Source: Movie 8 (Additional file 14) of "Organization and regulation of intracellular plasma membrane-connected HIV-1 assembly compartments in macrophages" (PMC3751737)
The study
The authors use membrane dyes, fluorescent probes and live imaging to study intracellular plasma membrane-connected compartments (IPMCs), the internal membranes where HIV-1 assembles in human monocyte-derived macrophages, and test what the actin cytoskeleton does in their organization and in virus release.

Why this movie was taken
It follows the HIV-1 structural protein Gag in living macrophages, with no drug treatment mentioned for this movie. Cells were nucleofected to express Gag-GFP (green; brighter where more Gag-GFP accumulates) and imaged 24 hours later by spinning disc confocal microscopy with a 60x oil objective. Other movies add an actin label and an actin inhibitor; this one has the green channel only. Single panel. The printed clock (red) runs from 0 to about 1 h 6 min over 198 frames, about 20 s per frame on average; the caption says 6 frames per minute, so the exact interval is unsure. The white X and Y arrows are each marked 24 µm.

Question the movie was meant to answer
Where is Gag-GFP in a living macrophage, and what, if anything, happens to its accumulations over about an hour?

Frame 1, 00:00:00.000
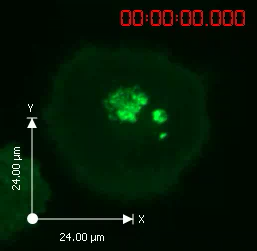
This human macrophage has been making HIV-1 Gag-GFP for a day, and it has concentrated the protein deep inside the cell rather than around its edge. Gag is made on cytosolic ribosomes. Its myristoylated matrix domain binds PI(4,5)P2-rich plasma membrane, where Gag molecules multimerise into a curved lattice that can bud as immature particles. In macrophages, earlier work places much of this assembly on IPMCs, sac-like and convoluted plasma-membrane infoldings that can stay connected to the surface and are supported by cortical actin.

The cell, nearly 40 µm across, holds three separate Gag accumulations: a lobed, granular mass about 10 µm wide, a rounded body of 3–4 µm, and a smaller spot. The unevenness of the large mass, and the dimmer interior of the rounded body, fit Gag lining folded membrane around a lumen better than a solid aggregate, though single particles cannot be resolved. Faint signal through the cytoplasm is probably unassembled Gag, and the cell margin is only slightly brighter. A neighbouring cell shows more diffuse signal, perhaps because its Gag is less assembled.

Without a membrane or actin marker, calling these IPMCs is an inference. The next hour tests whether they are fixed depots or compartments that move, remodel, fuse or divide.

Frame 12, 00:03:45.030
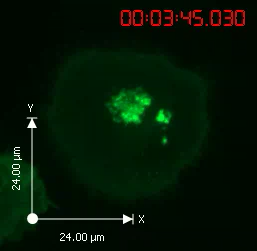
The Gag-bearing compartments keep their identity over these four minutes, but the smaller ones remodel. The large mass retains its main lobes and drifts less than 1 µm, as expected if Gag is held on a stable membrane scaffold, with only its fine texture changing. The rounded body changes most: its Gag now forms a bright patch on the side facing the mass, with a thin, broken rim around darker spaces elsewhere. That strengthens the case for Gag lining a lumen, probably because the membrane is folding or turning; a slight focus shift could also expose a different section.

The smallest accumulation moves about 1 µm farther from the rounded body, mostly in the first two minutes, and becomes more compact. This is far slower than sustained microtubule-motor transport, so passive drift or cytoskeletal remodelling is more likely. Faint puncta come and go nearby, including one now between the two; they could be small Gag-bearing membranes or thin connections crossing the focal plane, but no fission or fusion is resolved.

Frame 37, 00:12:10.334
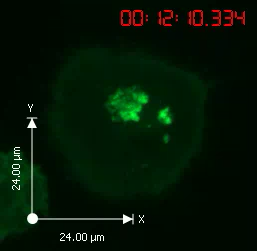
The smaller Gag-bearing compartments keep remodelling while the large one acts as a stable depot. The rounded body loses its thin-rimmed section: by about 6½ min its dark spaces have mostly closed, and it then becomes an angular, lobed body. Its membrane has probably folded or turned; bringing in more Gag isn't required, and a focus shift could contribute.

The smallest accumulation comes about 1 µm back toward this body by 8 min, then partly withdraws. That to-and-fro motion favours local wandering over steady departure. It also dims while the large mass stays bright, so bleaching alone is unlikely; it may have tilted or left the focal plane.

A faint punctum, possibly the one seen earlier between the two, appears successively nearer the large mass, about 3 µm over the last four minutes. It could be a small Gag-bearing membrane, but its identity is uncertain and it does not visibly merge. The cell margin also smooths a shallow notch without dragging the mass along.

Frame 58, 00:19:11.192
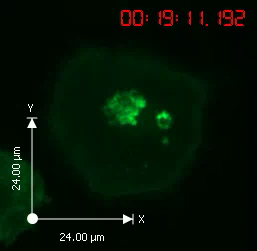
The rounded Gag compartment reopens into a ring, which strongly suggests its lumen persisted and was only folded or turned out of view when it looked closed. It rounds up within about a minute, then its dark interior widens over the next five or so, ending as a nearly complete rim around a space almost 2 µm wide. Gag remains patchy along that rim, with a thick cap on one side, perhaps where assembly is denser or membrane is folded. Inflation with fluid is possible too, although the body's overall size changes little.

The large mass also shows a darker pocket within its meshwork, so a focal shift may contribute to both changes. The mass and ring drift together by about 1 µm while the cell outline stays nearly in place, consistent with local cytoplasmic movement or a shared scaffold. The smallest accumulation shrinks and dims but stays separate. The faint punctum retreats about 2 µm from the mass before disappearing from view, arguing against steady delivery to it.

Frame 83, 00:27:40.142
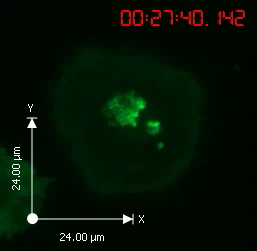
The rounded Gag compartment moves independently of the large depot, showing that it is a separate, mobile structure rather than a fixed lobe of it. It wanders by less than 1 µm for the first 2½ min or so, then brings its total displacement to about 3 µm, at roughly 0.5 µm/min. Its path is oblique to the depot: their centres close from about 9 to 7 µm, leaving an edge gap of 2–2.5 µm, and the rest of the movement carries it around the depot. The depot hardly shifts and the nearest cell margin stays in place, so this is neither the shared drift seen earlier nor a directed run to the depot. Motion this slow fits dragging by actomyosin flow or a membrane tether better than free motor-driven transport, although neither is labelled.

As it moves, the ring's lumen breaks into small dark pockets between bright Gag patches, a second open-to-folded change, with little change in the body's overall size. Tension on the membrane could cause this, but so could rotation. The smallest accumulation moves about 1.5 µm in the same direction without merging, perhaps through a shared scaffold. It also re-brightens, which suggests that its earlier dimming was tilt or focus rather than Gag loss. The depot keeps its lobes and dark pocket.

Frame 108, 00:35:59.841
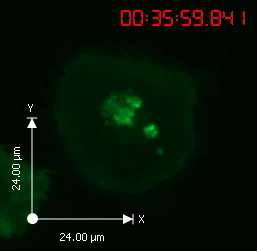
The rounded Gag compartment's approach to the depot stalls and partly reverses, so its earlier move did not lead to fusion. It stays almost in place for about 7 min, then shifts nearly 1 µm while the depot drifts slightly the other way, reopening the gap to roughly 3 µm. Intermittent cytoskeletal pulling or cytoplasmic flow now fits better than a steady pull toward the depot. Its lumen opens briefly around 30 min, then bright Gag-bearing ridges cross it, probably folded membrane.

The smallest accumulation holds position, then moves about 1.3 µm away after 30 min and dims as the larger body stays bright, again suggesting tilt or focus rather than Gag loss. On the depot, a dark cleft makes the lobe nearest the rounded body more distinct, though it remains attached in this plane.

The neighbouring cell develops a broad, soft patch of Gag signal near its lower edge, rising from about 1.6 to twice the level of its cell body. It could be Gag gathering there, or a thicker region or compartment coming into the section.

Bright puncta appear briefly outside the cell. They could be Gag-bearing particles or vesicles, or debris; none is seen leaving a compartment, so they don't demonstrate virus release.

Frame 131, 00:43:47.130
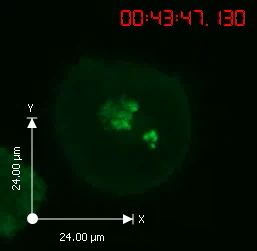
The two smaller Gag compartments come together, most likely because the membranes or cytoskeleton around them rearrange. The smallest moves in steps: within the first 80 s its centre goes from about 5.4 to 3.7 µm from the rounded body and it re-brightens, again favouring tilt or focus over Gag loss. It then wanders between about 3 and 4 µm for 5 min before closing to roughly 2.3 µm near the end. The rounded body becomes angular and three-lobed, and only a dim waist now separates the two. They may be touching or sharing a membrane neck, or simply overlap optically; Gag alone cannot show fusion.

The depot and rounded body both shift about 1.3 µm, and the whole cell body moves with them. Its margin draws in by about 2 µm on the trailing side while the opposite margin advances by up to 1 µm, so the centre of the outline moves about 1.4 µm. The compartments are therefore probably carried with the cell body, but the smallest body's extra approach needs something more local, perhaps a tether. The neighbouring cell keeps its soft Gag patch but loses its spiky protrusions, so both cells are reshaping their edges, possibly in response to a shared condition.

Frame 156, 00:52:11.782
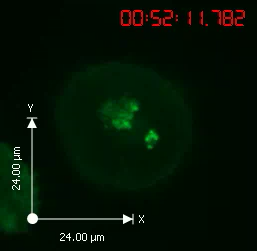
The two smaller Gag compartments stay together for the full 8 min, which makes a chance optical overlap less likely and favours a shared membrane or a tether. Their centres remain about 2–2.8 µm apart while the smallest swings roughly 1 µm around the rounded body's end. The rounded body opens into an arch, and faint Gag links its two arms to the smallest accumulation, enclosing a dark space. The pair could now be one folded sac with uneven Gag along its wall, or two sacs joined by a neck; Gag alone cannot show whether their lumens are continuous.

The depot keeps its lobes and position, though part of its meshwork fades, perhaps through slight focus change or bleaching. The cell meanwhile loses its remaining corner and becomes rounder, drawing that part of its margin in by nearly 2 µm. The centre of its outline hardly moves, and neither does the depot. This fits compartments that follow the cell body as a whole, rather than being dragged by whichever edge retracts. The neighbouring cell also retracts its near edge by nearly 2 µm.

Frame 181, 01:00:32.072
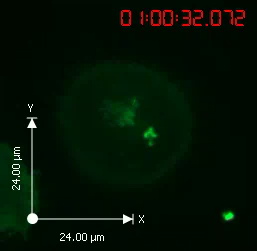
The depot's Gag signal falls by nearly half, mostly between about 53 and 58 min, then levels off, while the pair only 5-6 µm away loses about a tenth. Until now both had faded slowly, as bleaching would produce; uniform bleaching cannot explain this difference. Most likely the depot tilts or sinks out of the optical section: its lobes blur and dim in place, and the cell margin turns into a clearer ring, as a new section through a rounding cell would show. Real Gag loss remains possible, but no fragments are seen leaving.

The pair shifts nearly 1 µm together, with centres still about 2.5 µm apart, so a tether or shared membrane still fits. The rounded body's arch compacts into three lobes, and the links that enclosed the dark space shrink to a faint stalk, which weakens the single-sac reading.

A bright body about 2 µm across drifts in from beyond the field near 58 min with a smaller one close beside it. It moves several micrometres between frames, and the two separate before the smaller one leaves the field. They are probably floating freely. The larger is far too big for a single virion, and no exit from this cell is seen, so neither is evidence of virus release.

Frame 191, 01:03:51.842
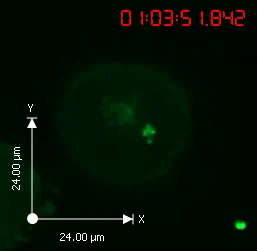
The two smaller Gag compartments still travel as a unit, which keeps a tether or shared membrane likely. They drift together by about 0.6 µm with their centres still roughly 2.5 µm apart. The rounded body keeps its three lobes, so little remodelling occurs here. The depot dims by a further third and its side lobe nearly vanishes, without visible fragments leaving. The pair dims by about 15%, faster than its earlier slow fade, while the cell's diffuse Gag holds steady, so a further small change of focus is more likely than bleaching.

The neighbouring cell becomes unstable. Its diffuse Gag falls by about a quarter, and from about 63 min it pushes out rounded protrusions, one 3–4 µm wide, that change between frames as blebs do. The steady diffuse signal in the main cell argues against bleaching, so the neighbour may be starting to leak. The largest bleb is brighter than the cell body by the end, perhaps because it still holds Gag that the body is losing.

The bright extracellular body tumbles and reverses direction, moving up to nearly 10 µm in 40 s. Brownian motion can move a 2 µm object about that far in medium, which supports free drifting, perhaps as a cell fragment or particle cluster, with no visible link to these compartments.

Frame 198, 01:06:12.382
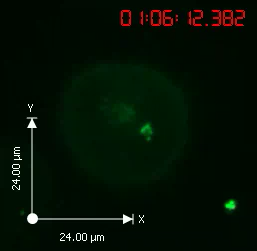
The neighbouring cell loses about three quarters of its remaining diffuse Gag-GFP in 2 min 20 s, half of it in the first minute, just after it blebbed. Its plasma membrane probably ruptured and soluble Gag leaked out; in mouse macrophages dying lytically, blebs likewise accompany loss of membrane integrity (PMC6294780). The labelled macrophage's diffuse signal stays steady, so bleaching is a poor explanation. The neighbour's blebs fade along with its body, but a faint, smooth outline of the cell stays in place, which makes detachment or movement out of focus less likely, though no dye reports permeability. A small spot persists within that outline near its edge and could be membrane-bound Gag that was retained.

In the main cell, the smallest compartment draws nearer the rounded body in the last 40 s, from about 2.6 to 2.1 µm, as the three lobes reopen into an arch around a dark space. This again fits linked, folded membrane, though fusion isn't shown. The depot stays dim and in place. Over the hour, Gag compartments have persisted while moving and refolding, with no resolved fusion, fission or virus release.

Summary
Gag binds the inner face of plasma-membrane-type membranes and multimerises there. In macrophages, earlier work places much of this assembly on IPMCs, internal membrane folds that can connect to the surface. This cell began with a roughly 10 µm depot, a 3–4 µm rounded body and a smaller spot, over faint, probably unassembled Gag. The depot kept its place within the cell. The rounded body alternated between folded shapes and a ring, clearest at 19 min, as expected for Gag lining a lumen. By about 28 min it had moved some 3 µm obliquely, closing about 2 µm on the depot, then stalled and drew away again without merging. From about 36 to 44 min the smallest body closed from over 5 to 2.3 µm from the rounded body, and the two then stayed together, probably tethered or sharing membrane. The cell outline shrank from about 39 to 31 µm as it rounded. All accumulations faded slowly at first, probably from bleaching; the depot then faded much faster from about 53 min, probably through leaving focus. A neighbouring cell blebbed and lost about 80% of its diffuse Gag between 60 and 66 min.

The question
The movie answers it partly. In this macrophage, Gag-GFP is concentrated in a few deep accumulations, with only faint signal in the cytoplasm and at the margin (0 min). These last about an hour but aren't static: the rounded body opens into a ring (19 min), comes briefly nearer the depot (28 min), and pairs with the smallest body (44 to 66 min). No fusion, fission or virus release is resolved. Whether the depot truly loses Gag is unclear, because a single optical section can't separate loss from movement out of focus. Without a membrane marker or surface-access test, the movie can't show that these are IPMCs. One main cell can't show what is typical, although a second Gag-GFP movie from the study also shows an accumulation reshaping within 37 min. In the study's latrunculin movie, Gag accumulations break into scattered pieces over about 90 min, a breakup not seen here.

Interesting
1. The two small compartments stay paired for over 20 min, and a faint stalk appears between them. They may share a membrane neck. Fusion between such compartments has been filmed in infected macrophages (PMC3726685), but here I am only fairly sure they are linked, and unsure that their lumens connect. A membrane dye with photobleaching of one body, or correlative electron microscopy, would test this.

2. The depot loses nearly half its signal in about 8 min while the pair loses about a tenth and the cell outline shrinks. The rounding cell probably lifts or tilts the depot out of the section; Gag loss is less likely but possible. I am moderately sure. Volume imaging with total Gag measured per compartment would decide, and lower light exposure would show whether rounding is phototoxic stress.

3. The neighbour builds up a soft Gag patch between about 25 and 50 min, which later fades; the cell then blebs and loses most of its diffuse Gag within a few minutes, while a faint outline and a small spot remain. Its plasma membrane probably ruptured, releasing soluble Gag. I am moderately sure of rupture, less so of what the patch and the spot are. A permeability dye and brightfield imaging would distinguish rupture from detachment.

